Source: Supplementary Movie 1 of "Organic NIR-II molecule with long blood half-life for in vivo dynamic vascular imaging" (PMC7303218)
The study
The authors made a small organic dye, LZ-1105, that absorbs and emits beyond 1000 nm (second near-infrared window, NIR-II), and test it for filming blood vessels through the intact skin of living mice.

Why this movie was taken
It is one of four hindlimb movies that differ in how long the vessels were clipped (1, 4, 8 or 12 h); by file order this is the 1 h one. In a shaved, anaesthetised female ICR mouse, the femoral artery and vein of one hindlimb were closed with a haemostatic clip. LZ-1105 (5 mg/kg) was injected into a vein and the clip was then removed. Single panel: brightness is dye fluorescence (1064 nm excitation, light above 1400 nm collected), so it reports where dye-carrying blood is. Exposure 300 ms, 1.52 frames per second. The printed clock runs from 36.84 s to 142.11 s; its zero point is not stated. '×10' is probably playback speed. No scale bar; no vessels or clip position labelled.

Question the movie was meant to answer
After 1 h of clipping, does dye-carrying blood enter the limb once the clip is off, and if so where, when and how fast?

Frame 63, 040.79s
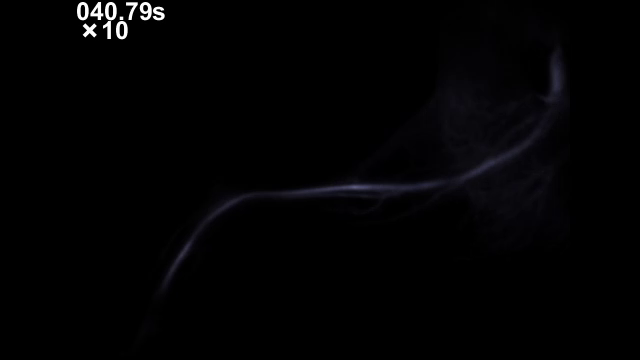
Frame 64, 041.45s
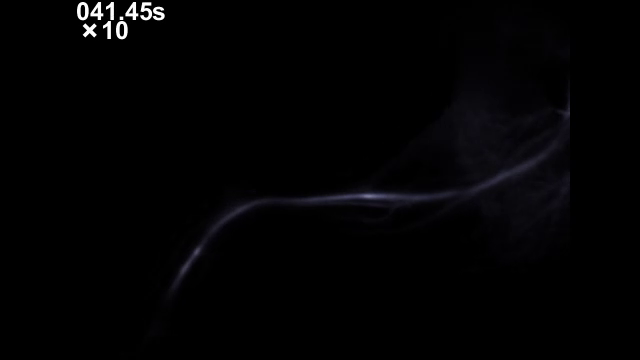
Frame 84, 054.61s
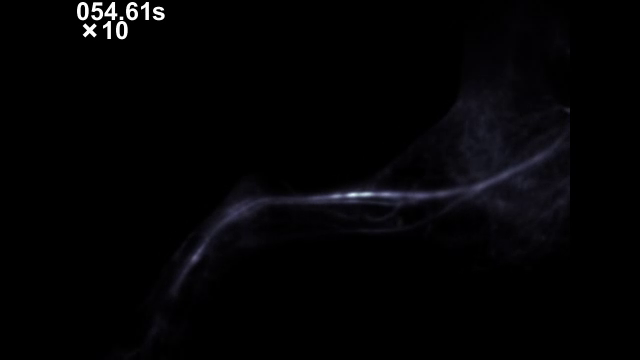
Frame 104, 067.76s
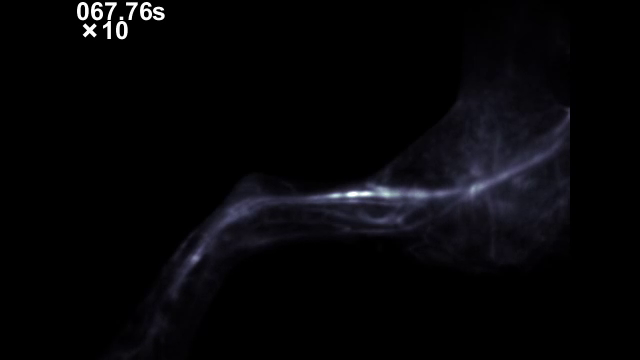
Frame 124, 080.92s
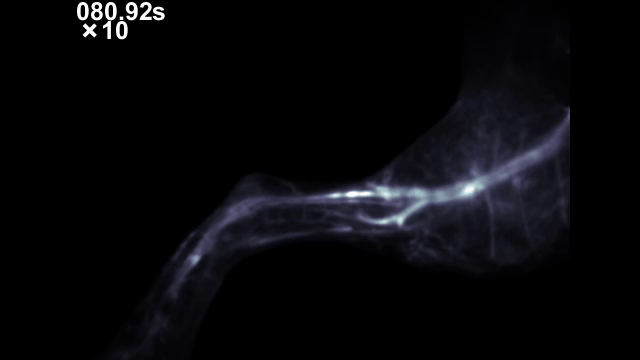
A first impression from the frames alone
A thigh tributary holds dye, releases it as one pulse, clears, and then refills. Seen: a short stub lights from about 53 s and stays almost unchanged for about 6 s (frames 84 and 89). A bright curved segment is present by frame 93 and has largely gone by frame 98, before sustained refilling begins. The notes give the pulse direction but treat the waiting stub separately. Inference: a hold followed by discharge suggests intermittent venous outflow, such as a valve opening, a muscle twitch, or undyed blood pushing a stalled column. The discharge coincides with the onset of wider brightening at about 59 s, so a shared pressure or breathing change is possible.

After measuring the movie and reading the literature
Dye pulse in thigh vessel follows limb-wide surge
In one mouse leg regaining blood after a one-hour clamp, a short side vessel glows faintly while brightening of the whole leg is paused, then carries one brighter pulse when the whole leg brightens again, dims for a few seconds, and finally fills for good.

When a clamped leg is reopened, dyed blood enters vessels still full of undyed blood, and small side vessels can brighten, dim and brighten again. The first reader saw this once in the thigh and proposed that dye was held and then released, perhaps by a local gate. The sequence is real; the release reading is not supported as worded.

A short vessel beside the looping branch begins to glow at frames 80-82, creeps, and nearly stalls. In frames 91-93 a brighter pulse reaches the trunk; by 97 it has dimmed, and lasting filling follows. In frames 70-140 it is the only large rise-fall-refill region, and the tissue does not move. But dye along the vessel rises 2.9 times between frames 89 and 93, and the part that should empty doubles first. The pulse is mostly new dye.

It arrives when the rest of the leg changes too. With the branch masked, brightness climbs at 0.26 levels per frame in frames 72-76, 0.015 in 83-89 and 0.35 in 90-97. Few pixels outside the branch gain during the pause; thousands do just after it. I infer that a limb-wide surge sent dyed blood through the vessel, less-dyed blood followed, and the loop then supplied more dye. Whether flow or dye supply paused cannot be tested: no flow, pressure, breathing or injection record exists.

Several measurements limit this. An earlier surge at frame 72 gave no pulse here. The 4 h movie has three motion-free rise-fall-refill vessels, and none clears on a limb-wide step; one was held for 85 frames. So dimming and refilling recur in that second movie, but the link to a limb-wide restart rests on one event in one animal. The 8 h and 12 h movies move too much for the same scan. Pixels are slightly more static in the pause than in most late frames, so video coding may sharpen the plateau.

The authors appear to have measured this vessel. Supplementary Fig. 47 marks its front from 54.00 to 65.39 s with one fitted speed, 0.0654 mm/s, although its points look slower early on; Table 8 gives the onset. The passages read mention no pause, dimming or refill, and Supplementary Figs. 43-45 and 47-49 do not plot them. Dilution of contrast at vessel junctions is ordinary. What is left is a modest caution: in this movie one front speed mixes a slow phase and a fast one.

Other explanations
1. Staged dye supply with steady flow, about 20%. For: two surges (frames 72 and 90); the pulse is mostly new dye. Against: the front creeps about 1 px in frames 85-89 and jumps 4.5 px at frame 91; but a threshold front also jumps when brightness rises, so this is weak.
2. Local gate at the tributary (valve, twitch, stalled column released), about 8%. For: sharp stub end; a 4 h branch is held for 85 frames and clears without a limb step. Against: here restart is limb-wide, the lower half fills rather than empties, and no movement is seen.
3. Video coding exaggerates the plateau, about 8%. For: 69-77% of lit pixels are unchanged per step in frames 83-89, at or slightly above the 18-75% of frames 150-159. Against: the restart ramps over many frames (artery 41, 48, 58, 63, 68), and the authors' own crops and plot show the same event.
4. Overlapping vessels, about 3%: the path looks continuous, though two limbs meet there and refill comes partly from the loop.
5. Motion or focus, under 1%.

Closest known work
Nearest and only paper opened: PMC7303218 (the source). Same: this vessel, this time, its front advance. Left as new: the rise-fall-refill sequence, its coincidence with a limb-wide restart, and similar dips in the 4 h movie. Abstracts only, not opened: PMC5862886 and PMC5679521 (NIR-II vessel imaging), PMC8492339 (venous valves). PMC3595196 was tried and is not in the open collection. That less-dyed blood dilutes or displaces contrast at a vessel junction is established knowledge, not tested here by a paper. Searches returned no report of the sequence, but none was specific enough to prove absence.

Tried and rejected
Release of the held dye as the whole pulse: rejected, integral rises 2.9 times. Motion or focus: rejected. Pure display gain: medians of the 89-to-97 ratio are 1.3-1.7 over x=160-559 and 1.0 over x=80-159, so uneven. Frozen video: not fully excluded, but the restart is a ramp. Limb step as a necessary trigger of clearing: rejected, 0 of 3 in 4 h. Repetition in 8 h and 12 h: scan defeated by motion. Periodic surges: only two, no period claimed.

